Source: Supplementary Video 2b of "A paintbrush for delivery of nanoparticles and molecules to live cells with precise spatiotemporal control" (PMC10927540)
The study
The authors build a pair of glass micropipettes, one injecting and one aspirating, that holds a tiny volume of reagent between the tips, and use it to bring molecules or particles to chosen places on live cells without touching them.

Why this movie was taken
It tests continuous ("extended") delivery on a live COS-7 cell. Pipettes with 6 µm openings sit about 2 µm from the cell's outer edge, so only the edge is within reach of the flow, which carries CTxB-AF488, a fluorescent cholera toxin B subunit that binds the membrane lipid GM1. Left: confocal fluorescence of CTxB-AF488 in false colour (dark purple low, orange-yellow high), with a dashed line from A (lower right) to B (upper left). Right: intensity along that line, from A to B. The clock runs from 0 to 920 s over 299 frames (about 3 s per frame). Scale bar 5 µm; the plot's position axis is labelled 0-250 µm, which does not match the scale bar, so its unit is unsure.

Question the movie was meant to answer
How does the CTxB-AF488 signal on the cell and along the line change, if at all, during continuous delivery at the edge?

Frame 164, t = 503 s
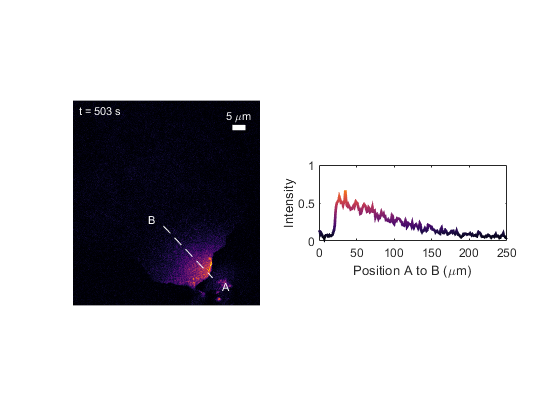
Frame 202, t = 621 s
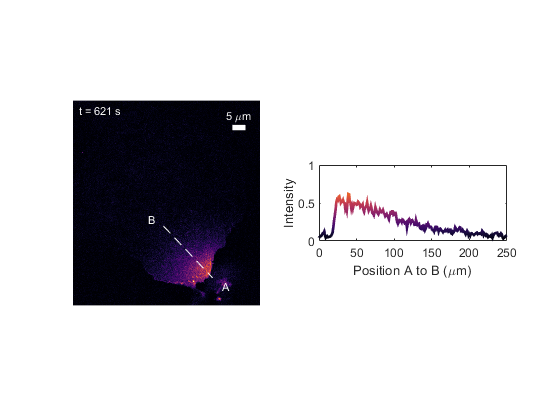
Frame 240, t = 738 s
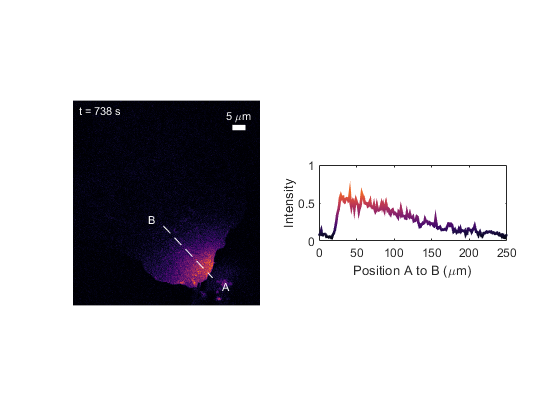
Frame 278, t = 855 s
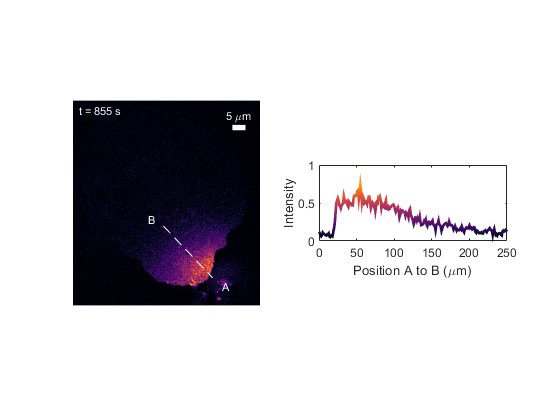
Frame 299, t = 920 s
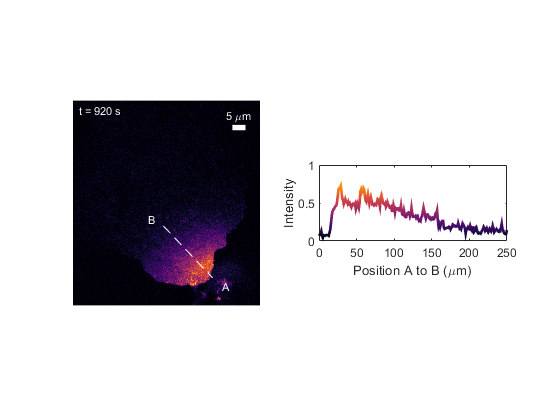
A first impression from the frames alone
A flat shoulder grows inward, a shape that a narrow source with constant diffusion does not give. Seen: the early profile falls away right behind the rim, but later a nearly level region about 0.5 high widens to about 6-7 µm, followed by a slope. Established: diffusion with one constant coefficient from a fixed narrow edge source gives its steepest slope beside the source. Inference: complexes may move faster where toxin is dense. CTxB can hold up to five GM1, and crowded toxin competing for receptors may hold fewer each, so loaded membrane would be more mobile than the sparse front. Direct binding across several µm, GM1 saturation, or edge curvature could make the same shape.

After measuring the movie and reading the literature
Dye cloud widened as the flat zone grew
In one cell, a flat bright zone really does widen inward from the fed edge, but the cloud of free toxin beside the cell was widening too, so the shape alone is no evidence that densely loaded membrane is more mobile; the cause was not tested directly.

What could not be tested comes first. There is one cell (1 of 1), the footprint over the membrane was never imaged, delivery was not stopped, and local mobility was not measured. The cause of the shape is therefore inferred.

The shape itself is seen. Cholera toxin B was delivered beside a COS-7 cell for about 13 minutes. In the plotted trace the innermost 5 µm has slope -0.52±0.01 per 100 units early and -0.03±0.01 late, while the next 5 µm steepens from -0.25 to -0.38. A strip beside the line agrees: its 85% point lies 2.0 µm behind the rim at 187 s, 1.6 at 431 s and 5.5 at 899 s. Clipping is absent, and display scaling alters height, not shape.

The reader's premise was a fixed, narrow source. In this movie the source is not fixed. Free toxin is visible as a cloud outside the cell; its core stays nearly constant while its half-intensity radius grows from 5.0 to 7.6 µm, and two patches about 8 µm from its centre brighten 3.6- and 6-fold. Whether it spread equally over the membrane is unseen.

Constant-diffusion simulations on the cell outline favour a saturable source growing at the measured rate (rms 0.212, D 0.17 µm²/s) over a fixed disc (0.252), a narrow rim source (0.27-0.28) and a narrow source with density-dependent mobility (0.260).

Several measurements go against this reading. The cloud widened before 431 s without the 85% point advancing, and after it the 85% point moved twice as far as the cloud. The fitted source centre sat about 3 µm nearer the cell than the measured one. The model underfills the shoulder and overshoots early. The lowest residual (0.197) came from adding density-dependent mobility to the growing source, with one extra parameter. Rim geometry and thickness probably contribute too.

The paper plots the band in Fig. 3d and discusses only clusters; its text calls the fed zone a thin crescent, and the cloud is not visible in Fig. 3c. Its envelope-stability test covers 50 frames of 55 ms. Probe physics ties confinement extent to the flow ratio. The valency mechanism has an unfavourable precedent in COS-7 (PMC3325267).

Conclusion: observation confirmed; interpretation not supported, though not excluded (about 10%). A widening footprint with local saturation and ordinary diffusion is the most likely cause (about 55%). What is left as new is a technical caveat: this movie should not be read with a fixed-source diffusion model. Imaging a non-binding dye over the cell, or stopping delivery, would decide.

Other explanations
1) Density-dependent mobility (reader's idea), about 10% as main cause. For: adding D(c) lowers rms from 0.280 to 0.260 (narrow source) and from 0.212 to 0.197 (growing source, alpha 1.3), the lowest of all fits. Against: modest gain for one extra parameter; with a narrow source it still cusps at the rim (5.23 at 1.5 µm, data 4.45) and is worse than a growing source at constant D. PMC3325267 reports that COS-7 toxin with one or two GM1 sites diffused only slightly differently from five-site toxin. That bears on valency, not on every crowding effect. Untested here.
2) GM1 saturation in a fixed wide footprint, about 15%. For: the plateau levels while the front advances. Against: fixed-disc rms 0.252-0.302 and a still falling inner profile at 899 s; the visible cloud is not fixed.
3) Geometry and optics (thin curved rim, two membranes in one optical slice, thickness, rim movement), about 15%, and a likely contributor. For: a narrow fixed source with constant D and no saturation (rms 0.270) is close to the data from about 7 µm inward late on, and differs mainly near the rim; the cell edge moves toward the pipettes before delivery. Against: the early profile at the same rim is steep, so static optics alone fail.
4) Clusters, endocytosed label or other, about 5%. Clusters exist (Fig. 3d), but the shoulder persists in an averaged strip beside the line.

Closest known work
PMC10927540 (source; opened): same experiment plotted in Fig. 3d, shoulder not discussed.
PMC3325267 (opened; nearest on mechanism): CTxB FRAP in COS-7, slow actin-confined diffusion; cites earlier work where one- or two-site toxin diffused only slightly differently. Same probe and cell line; whole-cell label, no gradient.
PMC4500946 (opened; nearest on the delivery explanation): confinement extent of two-aperture probes depends on the flow ratio, and surface patterns record the maximal extent of a fluctuating flow. Not on cells or GM1.
PMC4829222 and PMC8209009: openings seen only, not opened.
Left as new: only that in this one movie the free-dye cloud widens by about half while the flat zone grows, a technical caveat and not new biology.

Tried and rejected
Clipping: rejected. Display rescaling: present but cannot flatten a profile if linear. Clusters on the line: rejected by the side strip. First fit run timed out without output; redone on a coarser grid. Fits use a static mask, about 1 µm grid, one or two starts; adjoining pixels and times are correlated, so rms values rank models and are not significance tests. A growing disc without saturation gave 0.242. The 157 s row of a check has a misplaced rim and was dropped. Cell-cloud residual correlation r about 0.5 not used: shared gain noise would give it. Withdrawn from my first version: that the rim gap had full core brightness from 161 s; that patch lies in the cloud core, and the line strip shows a dimmer gap early.

